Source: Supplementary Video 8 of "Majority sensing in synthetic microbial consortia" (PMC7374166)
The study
The authors engineer two E. coli strains that exchange quorum-sensing signals, and test how gene expression depends on the proportions of the strains. Each strain makes its own signal, and each strain's signal represses signal production in the other.

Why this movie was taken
It is a replicate of a version of the circuit in which each strain's fluorescent reporter is switched on by the signal from the other strain. One strain carries sfCFP (cyan), the other sfYFP (yellow); both proteins are tagged for degradation. Colour shows reporter expression, so a dark cell may belong to either strain. Both strains were loaded into a cell trap beside the media channel of a 'Hallway' microfluidic device, with constant fresh LB, xylose and no IPTG or ribose. Strain proportions can drift in this device. Single panel: phase contrast (grey) merged with cyan and yellow fluorescence, ×100 objective, one image every 6 min, printed clock 0 to 618 min. Scale bar 50 µm.

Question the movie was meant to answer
How does fluorescence of each colour in the trap change over time, and how does it relate to the make-up of the population?

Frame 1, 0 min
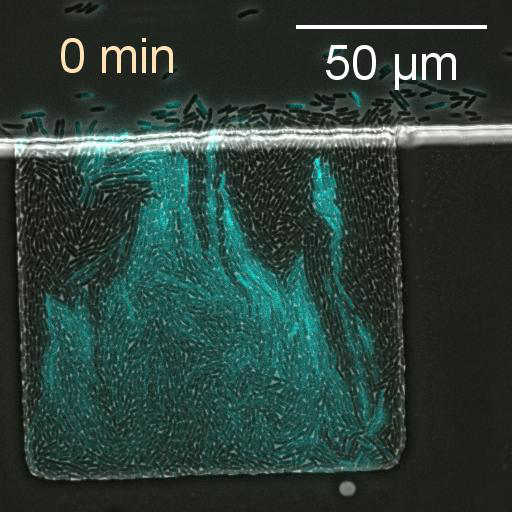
Two *E. coli* strains share this trap as a packed sheet of rods. Growth pushes surplus cells through the open side into the channel, where medium carries them off and washes away diffusing quorum-sensing signals. Each strain's signal represses the other's signal production, so the pair form a toggle switch split between two cell types, and each reporter reads the partner's signal. sfCFP therefore means its strain is sensing the sfYFP strain's signal. Because the reporters are degradation-tagged, their fluorescence should follow current signalling. The experiment asks how that output changes as strain proportions drift.

At the start, the toggle appears to sit on the side where the sfYFP strain's signal dominates: sfCFP is on throughout a large domain filling the centre and most of the back, while no sfYFP is evident. Yet sfCFP-expressing cells already occupy roughly three-quarters of the trap, so their reporter is on although their strain is probably the majority; it may lag a recent shift, or a minority of signal makers may suffice. The dark blocks along the sides and near the opening are probably sfYFP-strain cells with their reporter off; along one side they reach the back corner, where dark and sfCFP cells are intermingled. Long, sharp-edged strips suggest lineages drawn out by growth toward the exit. sfCFP is brightest in strips bordering dark cells and dimmer deeper in, consistent with stronger signal near its source, although better oxygen supply for chromophore maturation toward the channel could contribute.

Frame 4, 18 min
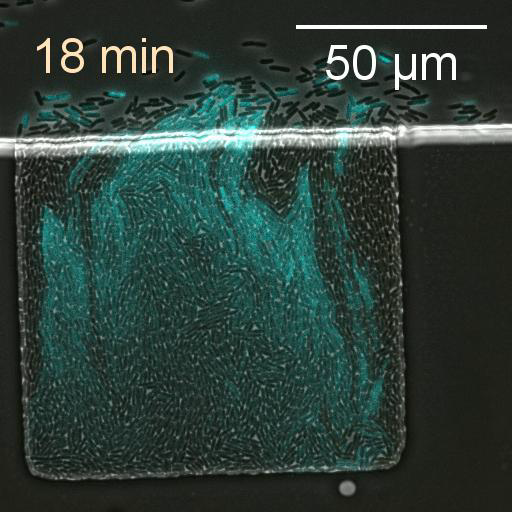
The sfCFP strain is taking over the trap and, in doing so, probably losing the partner signal that keeps its reporter on. Growth from the back carries lineages outward: the tip of the sfCFP domain near one side wall advances about 23 µm in 18 min, accelerating as it goes, and the dark blocks near the opening shrink as their cells are pushed into the channel. The sfCFP domain fills most of the back, so its descendants replace most of what leaves. One back corner is the exception: dark cells there remain mixed with sfCFP cells at the wall.

Meanwhile sfCFP fades across the core and back, halving about every 13-14 min. This dimming is gradual and has no sharp lineage boundary, so it looks like falling expression within the same strain rather than invasion by dark cells. If the tip is pushed by all the growth behind it, its advance implies doubling in roughly 30 min, so dilution alone is too slow and degradation of the tagged reporter probably contributes. sfCFP persists best in flanks beside dark strips, including deep ones, which favours distance from the signal source over oxygen supply. Less partner signal should also derepress the sfCFP strain's own signal production, but no clear sfYFP response is visible yet.

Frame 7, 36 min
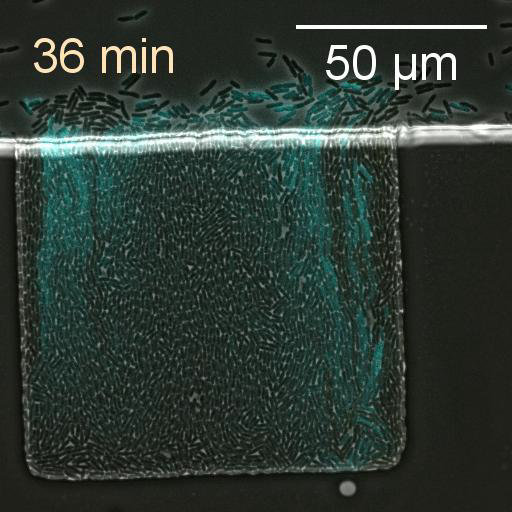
The sfCFP strain has pushed most of the presumed sfYFP-strain cells out of the trap, and its own reporter is shutting down as that signal source shrinks. The two dark blocks near the opening are gone by 30 min, and the sfCFP tip near one side wall covers its last ~18 µm to the exit in about 12 min. It moves faster than before, as expected when cells nearer the exit are pushed by all the growth behind them. The remaining dark lineages are thin files along the side walls, where they still reach deep into the trap. On one side they run back to the corner, where a few dark cells stay intermingled with sfCFP cells at the back wall and could found a lasting lineage.

The dim core now extends almost to the opening, partly because faded cells are carried outward. sfCFP persists mainly beside the dark files, so poor oxygen supply becomes a weaker explanation and loss of partner signal a stronger one. Signal washout into the channel may add to dimming at the mouth. The dark files show no convincing sfYFP yet, so the toggle's other arm has not visibly responded.

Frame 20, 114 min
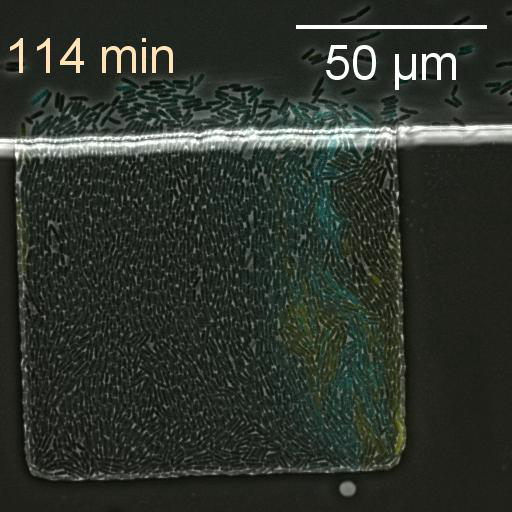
The toggle is swinging toward the sfCFP strain's signal: sfCFP has nearly vanished across the core and the side where only a thin dark file remains, and sfYFP has now come on. It appears first, weakly, in the back corner around 72 min, then in a neighbouring interior patch by 90 min, and spreads by 114 min. Faint sfYFP in the opposite wall file supports the earlier guess that dark files were sfYFP-strain cells. The lag after sfCFP's decline fits derepressed signal production followed by accumulation, sensing and reporter maturation.

sfCFP persists beside the sfYFP-strain lineages, so those cells probably still make signal that acts locally, and the switch is incomplete there. sfYFP is weaker near the opening, perhaps because signal washes out.

The sfYFP strain was not simply being displaced, as I suggested: along one side wall its presumed lineage widens to roughly 15 µm near the opening, showing proportions can drift back locally.

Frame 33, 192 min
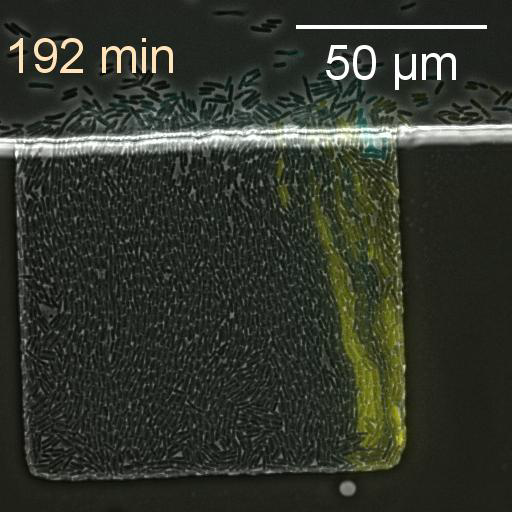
The toggle has now flipped almost fully to the sfCFP strain's signal. sfYFP brightens severalfold in the lineages along one side wall, and the formerly dark block near the opening also turns it on, which supports its identity as sfYFP strain. sfCFP fades even in threads squeezed between sfYFP-expressing files. Since those cells still have sfYFP-strain neighbours, that strain's signal production is probably repressed, beyond any loss of source cells.

sfYFP is strongest at the back and weaker toward the channel, as expected if the signal washes out there; oxygen supply would favour the reverse. The exception is a cluster of a few sfCFP cells enclosed by the sfYFP-strain block at the mouth corner. It is dim at 120 min, brightens nearly twofold by about 174 min while sfCFP fades elsewhere, and is dimming again by 192 min. Washout there may relieve repression of the surrounding cells' signal, although better oxygen beside the channel could also raise its fluorescence.

Growth keeps reshaping the mixture: the interior sfYFP patch stretches, accelerates outward and is nearly expelled, and the opposite wall file disappears. The back-corner lineage survives and feeds a file toward the exit. The bright reporter therefore marks a minority, while the dark majority is probably sfCFP strain.

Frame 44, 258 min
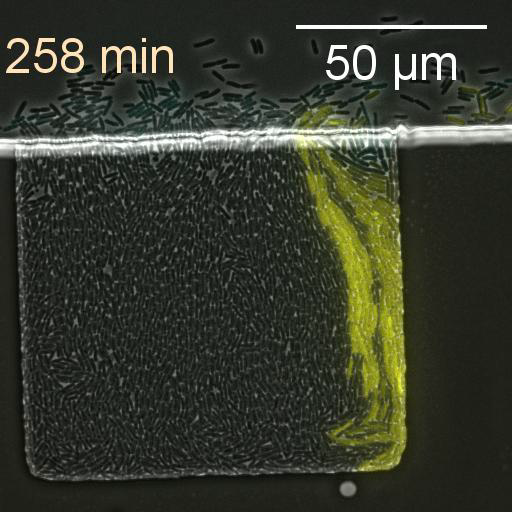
The sfCFP strain's signal is tightening its hold on the toggle. sfYFP keeps brightening, mainly through more expression per cell: its average brightness rises almost twofold while the sfYFP area grows only about a quarter. The inner file nevertheless widens at mid-depth, from roughly 5 to 8 µm, and more nearer the mouth, so there are also more sfYFP-strain cells there. Bright sfYFP now reaches the mouth along this file. Part of that reach is bright cells carried outward by growth, but signal may also now build up enough to offset washout. The sfCFP threads between these files are dark or squeezed out, consistent with continued repression of the partner signal.

The mouth-corner sfCFP pocket gains cells but dims strongly. Its loosely packed cells seem sheltered as the main outflow bends around them. Faint sfCFP in expelled cells, including some far from sfYFP lineages, suggests that basal expression with better oxygen, not just relief from repression as I proposed, could contribute.

At the back, dark cells, probably sfCFP strain, wedge into the base of the inner sfYFP file. Cut off from its root, that file would probably be carried out, while the corner lineage still holds.

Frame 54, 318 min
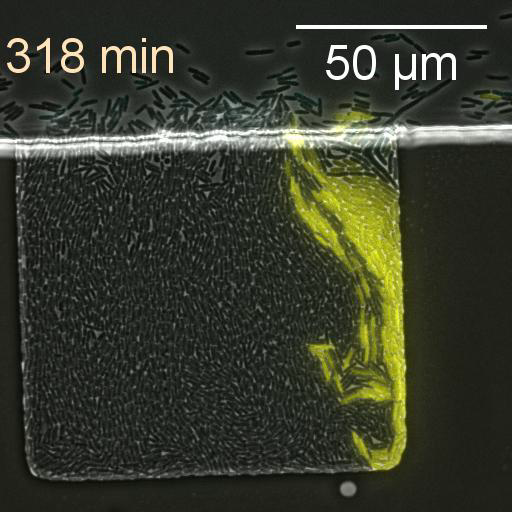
The sfCFP strain is now cutting sfYFP-strain lineages off from their source at the back while the toggle stays in the same state. Dark cells, presumably sfCFP strain, expand near the back corner and push a strand of sfYFP cells outward, its inner tip travelling roughly 24 µm in an hour. The inner file frays into separate threads and is carried out, as predicted for a lineage losing its root. The wall file remains continuous with the back corner, where sfYFP cells are also sending a new spur into the interior.

sfYFP stays bright in the thinning files and strengthens toward the mouth, where the wall lineage spreads into a wedge. Expression per cell and strain abundance therefore diverge: near mid-depth, sfYFP-strain cells become scarcer but keep receiving strong partner signal, probably because most surrounding cells make it.

The sheltered mouth-corner pocket has nearly lost sfCFP despite its exposure to the channel. This weakens my suggestion that washout there relieves repression of the sfYFP strain's signal.

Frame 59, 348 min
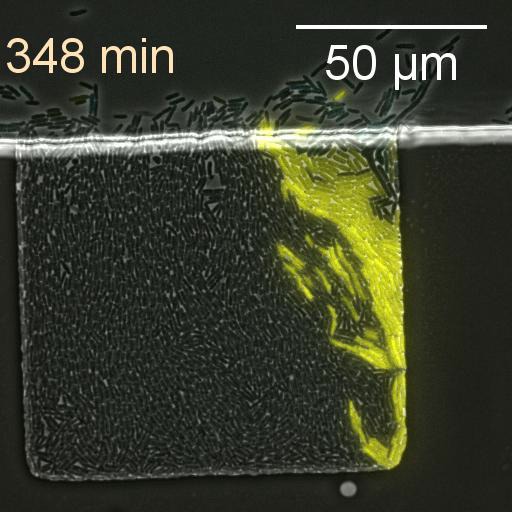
The toggle holds on the sfCFP strain's signal while growth breaks up the sfYFP lineages and carries them outward. The remnant of the inner file leaves through the mouth, and the strand displaced from the back corner travels about 27 µm in 30 min, more than twice its earlier speed, as expected where more cells are dividing behind it. The strand splits into short files separated by dark, probably sfCFP-strain, cells. Even these scattered cells keep strong sfYFP, consistent with a shared, diffusible signal from the surrounding majority.

Near the mouth, the sfYFP-strain wedge broadens and partly fills the sheltered corner pocket, leaving dark cells against the wall. Local abundance there is rising, though its supply looks precarious: deeper in, dark cells enlarge their own pocket and appear to pinch the wall file almost through. That weakens the continuity I described at 318 min. The back-corner cells still extend two files outward, so they remain a possible founding lineage.

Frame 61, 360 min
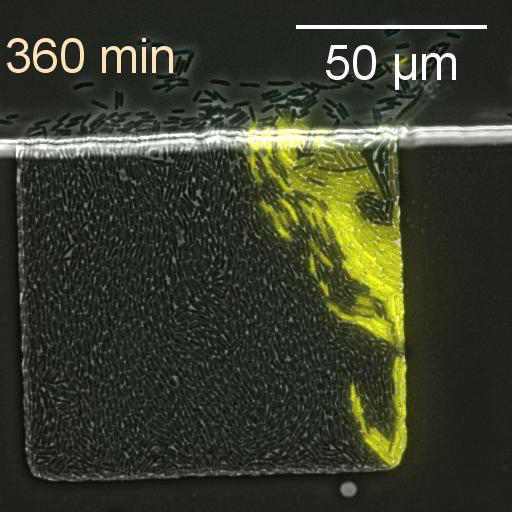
The sfCFP-strain majority has now all but cut the large sfYFP wedge off from its founders, with the toggle state unchanged. Dark cells reach the side wall, or nearly so, and the pinch has moved outward only about 4-5 µm in 12 min. The back-corner founders barely shift, although the tip of their inner spur advances about 5 µm. The displaced short files travel much faster: their leading cells cover roughly 25 µm to reach the mouth, their trailing cells about 16 µm. This gradient, expected when each cell is pushed by all the growth behind it, pulls the files apart and interleaves the strains.

sfYFP is dimming within the broad wedge near the mouth but stays bright along its border with the dark majority. Washout may contribute, yet border cells equally near the channel remain bright, suggesting distance from the signal source matters too, as for early sfCFP. However, those bright cells arrived recently from deeper and may carry reporter made there. This qualifies my view of the signal as evenly shared.

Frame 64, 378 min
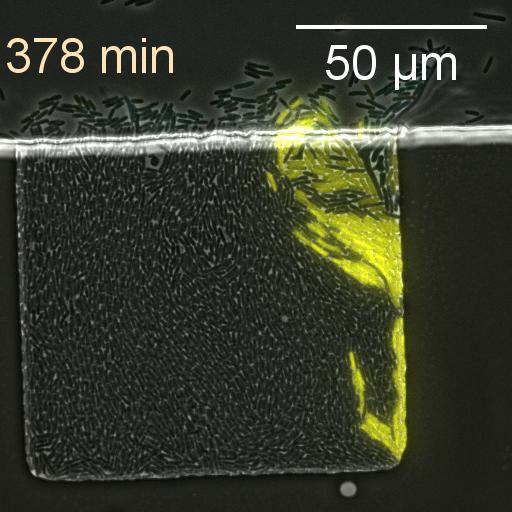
The sfCFP-strain majority is displacing the large sfYFP wedge toward the exit, while the toggle state holds. The pinch at the side wall moves outward about 10 µm in 18 min, slightly faster than before, and the back-corner wall file advances just behind it. Dark cells also narrow the base of the inner spur, so that branch too may soon lose its source. The short displaced files are mostly expelled, shifting the wedge's bright edge at the mouth several micrometres toward the wall.

Within the wedge, a compact dark cluster beside the wall, probably sfCFP strain, at first enlarges almost in place, drifting slightly inward if at all. Between 366 and 378 min it is drawn into a slanting band from the wall across most of the wedge. Outflow deflected around the sheltered corner would produce this shear, so both growth and shear mix the strains.

sfYFP remains bright inside the band but dim in cells outside it, even those touching dark cells. This weakens my distance-from-source explanation and favours washout near the channel, although contact is recent and the reporter needs time to respond.

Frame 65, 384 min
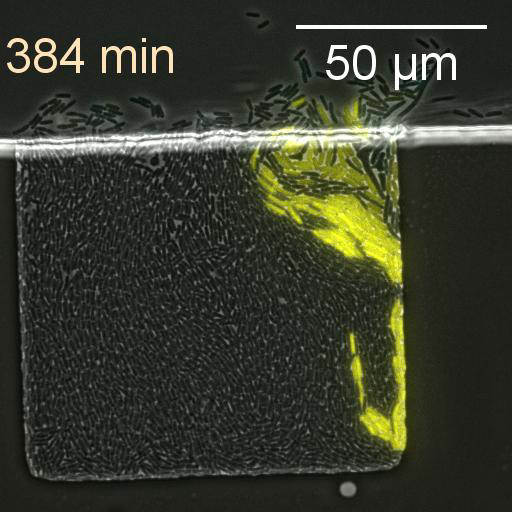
The sfCFP-strain majority has now separated the large sfYFP wedge from the back-corner lineage, and it may be undercutting that lineage too. At the side wall, the pinch moves outward about 6 µm in 6 min, faster than before, and opens into a dark gap of roughly 4 µm. At the back, the lowest sfYFP-expressing cells shift outward about 3 µm and dark cells appear beneath them. If these belong to the sfCFP strain, the founders are losing their protected position, which weakens my view of them as a secure source. The inner spur also advances about 5 µm and stays thin at its base.

Growth drives the wedge outward and about 6 µm toward mid-trap at the mouth. Its dark band bends around with it, while dark cells along the corner wall appear to slip inward, suggesting rotation as well as shear. sfYFP stays bright inside the band and dim outside, so the toggle state holds despite this displacement.

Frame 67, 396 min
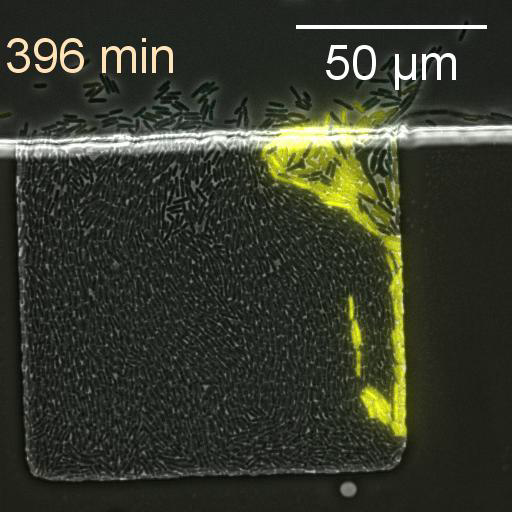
The sfCFP-strain majority keeps pushing the sfYFP strain outward, but it has not sealed off the side wall. The wedge's base moves about 12-13 µm in 12 min and the wall file's leading cells about 15 µm, closing the dark gap; dark cells there were presumably squeezed aside. The two lineages now touch through a thin, patchy bridge, so the separation I reported at 384 min was only temporary.

The inner spur does lose its source: its tip advances about 10 µm while a dark gap of roughly 3 µm opens at its base. The lowest sfYFP-strain cells rise another 4 µm or so, with dark cells beneath them, consistent with continued undercutting.

The wedge shrinks as its dim outer cells and much of the dark band are expelled. sfYFP now shines strongly at the mouth, most simply because growth carries bright cells there faster than degradation and dilution clear the reporter. The toggle state therefore appears unchanged even as sfYFP-strain abundance falls.

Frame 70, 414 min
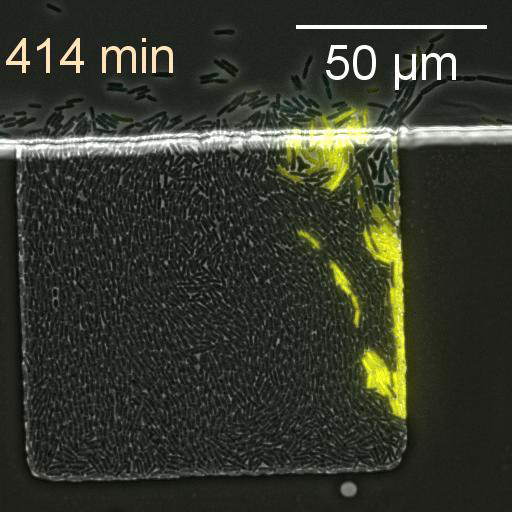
The sfCFP-strain majority now breaks the bridge between the wedge and the wall file. Dark cells, probably sfCFP strain, fill the gap by 402 min and widen it, so the reconnection I reported was brief. The back-corner founders are losing ground too: the lowest sfYFP-expressing cells shift outward another 4-5 µm, leaving dark cells between them and the back wall.

Position decides how lineages deform. The detached spur remnant is carried about 22 µm, curving toward mid-trap as its leading cell or cells break away, while its rear moves about 13 µm. The wall file's head instead advances only about 6 µm and swells into a lobe roughly 9 µm wide with cells turned sideways. It probably buckles where it pushes into the slow, sheltered corner.

The old wedge shrinks and dims at the mouth, consistent with expulsion, dark-cell mixing and signal washout. Even the isolated deep fragments stay bright, so they probably still receive the majority's signal and the toggle state holds.

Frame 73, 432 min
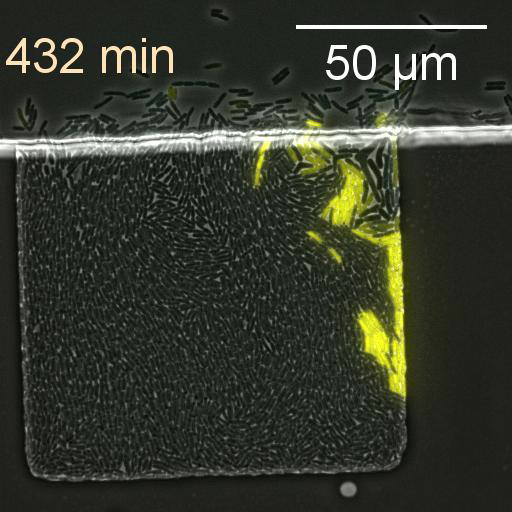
The sfCFP-strain majority is carrying the whole sfYFP lineage toward the exit, including its founders, while the toggle state holds. The lowest sfYFP-expressing cells move out another 5 µm or so, leaving nearly 20 µm of dark cells behind them. Fragments farther out travel about 19 to 36 µm, curving toward mid-trap and splitting. If each cell is pushed mainly by growth behind it, these speeds imply doubling in very roughly 30 to 40 min.

The wall file's lobe supports the buckling idea: it first arcs around the sheltered corner, then folds toward mid-trap by 432 min, leaving only a thin, partly dim strand to the wall. Behind it, the wall file thickens slightly and the spur advances about 10 µm, still narrowly attached, so sfYFP-strain growth probably continues but without a hold on the back.

sfYFP stays bright in deep cells and single-file fragments but dims beside the loosely packed corner, consistent with signal washout there.

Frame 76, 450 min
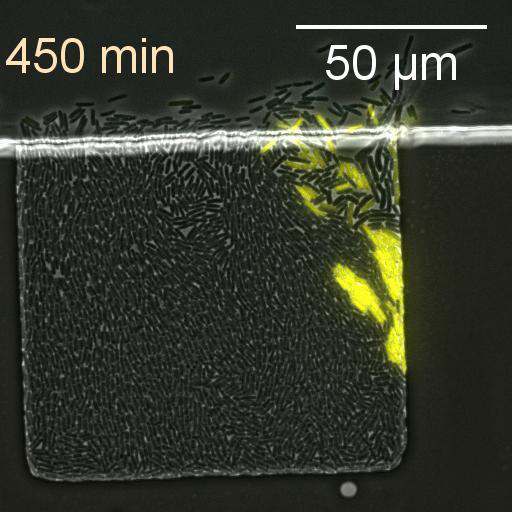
The sfCFP-strain majority is now lifting the remaining sfYFP founders off the back as a block, while the toggle state holds. The lowest sfYFP-expressing cells move outward about 7 µm, faster than before, so the dark zone beneath them grows from roughly 19 to 26 µm. If dark-cell growth fills that zone, it implies doubling in about 40 min, in line with my earlier estimate. The spur's tip travels about 14 µm toward mid-trap, and by 450 min its base appears cut off by dark cells. The wall file itself thins to a patchy neck above the founders.

Near the mouth, the folded lobe is drawn into a thin arc by 444 min, then breaks up and is largely expelled, leaving dimmer cells among loosely packed dark ones. Washout plus dilution would explain the dimming. Behind it, the wall file's head widens to roughly 9 µm, probably compressed against the sheltered corner as before. sfYFP stays strong there and deeper in, so this strain keeps receiving the partner's signal even as its hold on the trap weakens.

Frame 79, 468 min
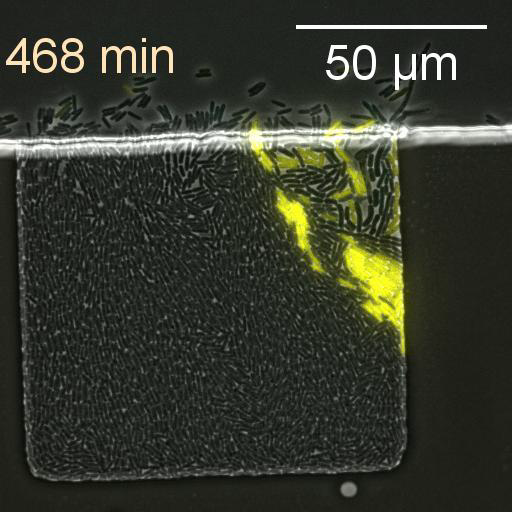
The sfCFP-strain majority is prying the remaining sfYFP lineage away from the back, while the toggle holds. The detached spur accelerates as more growth accumulates behind it: its front travels about 8, then 11, then 20 µm per 6 min. It stretches, and its leading cells appear to break off and reach the mouth. The rest follows more slowly and thins, again showing how outflow divides a lineage.

At the side wall, the head of the sfYFP file does not advance. Its edge at the wall retreats several micrometres as crosswise dark cells from the loose corner press deeper, so it spreads to about 15 µm toward mid-trap. Founders pushed from behind crowd into it, largely closing the neck that I thought might sever. Only a thin strand trails behind, its lowest cells about 31 µm from the back.

The corner is therefore not merely sheltered: its cells push inward, probably by local growth or recirculation. sfYFP stays dim there and bright in packed lineages, consistent with signal washout near the channel.

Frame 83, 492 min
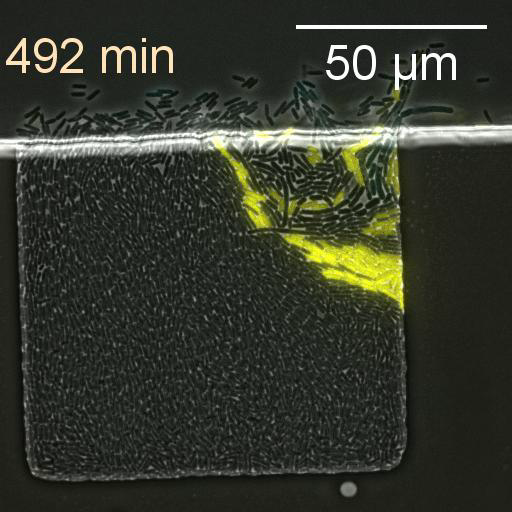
The sfCFP-strain majority now squeezes the last packed sfYFP lineage between its own outflow and the corner cells. Founders at the side wall rise about 11-12 µm, leaving roughly 42 µm of dark cells behind them, while the head's outer edge barely moves. The block flattens and extrudes sideways: as the old spur leaves, a new one reaches the mouth at about 11-13 µm per 6 min. Corner cells then push through its base, led by an unusually long dark cell or chain. By 492 min they nearly separate it from the wall block, confirming that the corner presses inward. Dim sfYFP cells also persist there, so the strain has a second foothold.

sfCFP faintly returns in corner cells near the mouth, identifying them as sfCFP strain. Washout of their signal could derepress the neighbouring sfYFP strain's signal. However, in a companion replicate of this circuit, similarly faint sfCFP appears beside the channel far from any sfYFP-expressing cells, so low basal expression with better oxygen is at least as likely; some expelled cells here also show faint sfCFP. Packed sfYFP cells stay bright, so deeper in the toggle holds.

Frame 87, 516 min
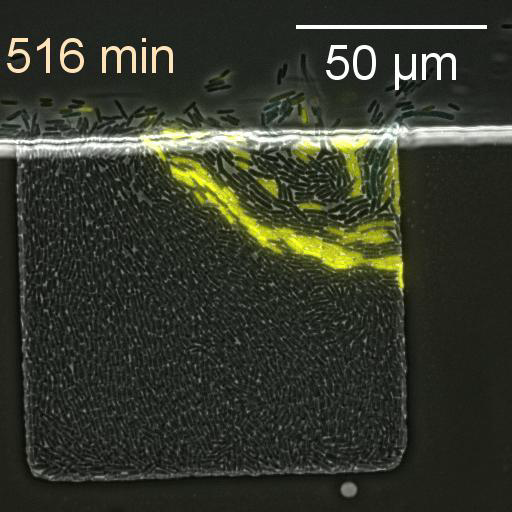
The last packed sfYFP lineage is being drawn out along the boundary between two growing populations: the sfCFP-strain majority pushing outward and the corner community pushing back. Corner cells complete the cut by 498 min and the severed spur leaves. The wall block then extrudes another arm, advancing about 9 µm and then faster, which reaches the mouth by 516 min. Its root at the wall thins from about 13 to 4 µm as its rear rises while its outer edge stays put, so the block probably loses cells sideways faster than it replaces them.

The arm now exits about 18 µm nearer the opposite wall, giving the corner community roughly two-thirds of the mouth. This is now a lasting population, not just a stagnant pocket. Within it, sfCFP cells stay faintly on between dim sfYFP files; local signal exchange under washout or basal expression near the channel could each explain this. The inner dim sfYFP patch stretches from about 10 to 18 µm. The arm remains bright, so the deeper toggle state appears unchanged.

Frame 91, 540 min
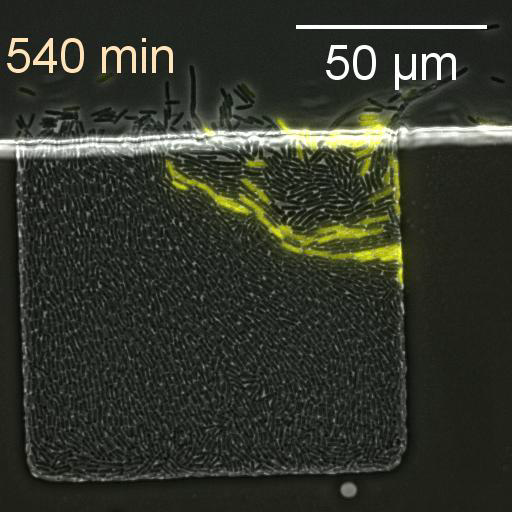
The sfCFP-strain majority draws the packed sfYFP arm out into thin files without expelling its source at the wall. Mid-arm width falls from roughly 8 to 3 µm as cells slide toward the mouth. The root stays about 4 µm thick, and the lowest sfYFP-expressing cells rise only 1-2 µm in 24 min, far slower than before. Growth there now probably roughly offsets loss, tempering my view of a steadily draining block.

The corner community also flows: a dim sfYFP patch on its inner side slides about 14 µm toward mid-trap, and the innermost patch lengthens into strands that join the arm. Outflow apparently shears corner cells along, so this population both grows and feeds the exit.

sfCFP fades in the mouth-corner cells by about 528 min, some still in place, while sfYFP-expressing cells spread along the mouth. The return of sfCFP was therefore transient, so local relief from repression was weak or brief. The arm dims slightly, though thinner files also blur less light together, so the toggle probably holds.

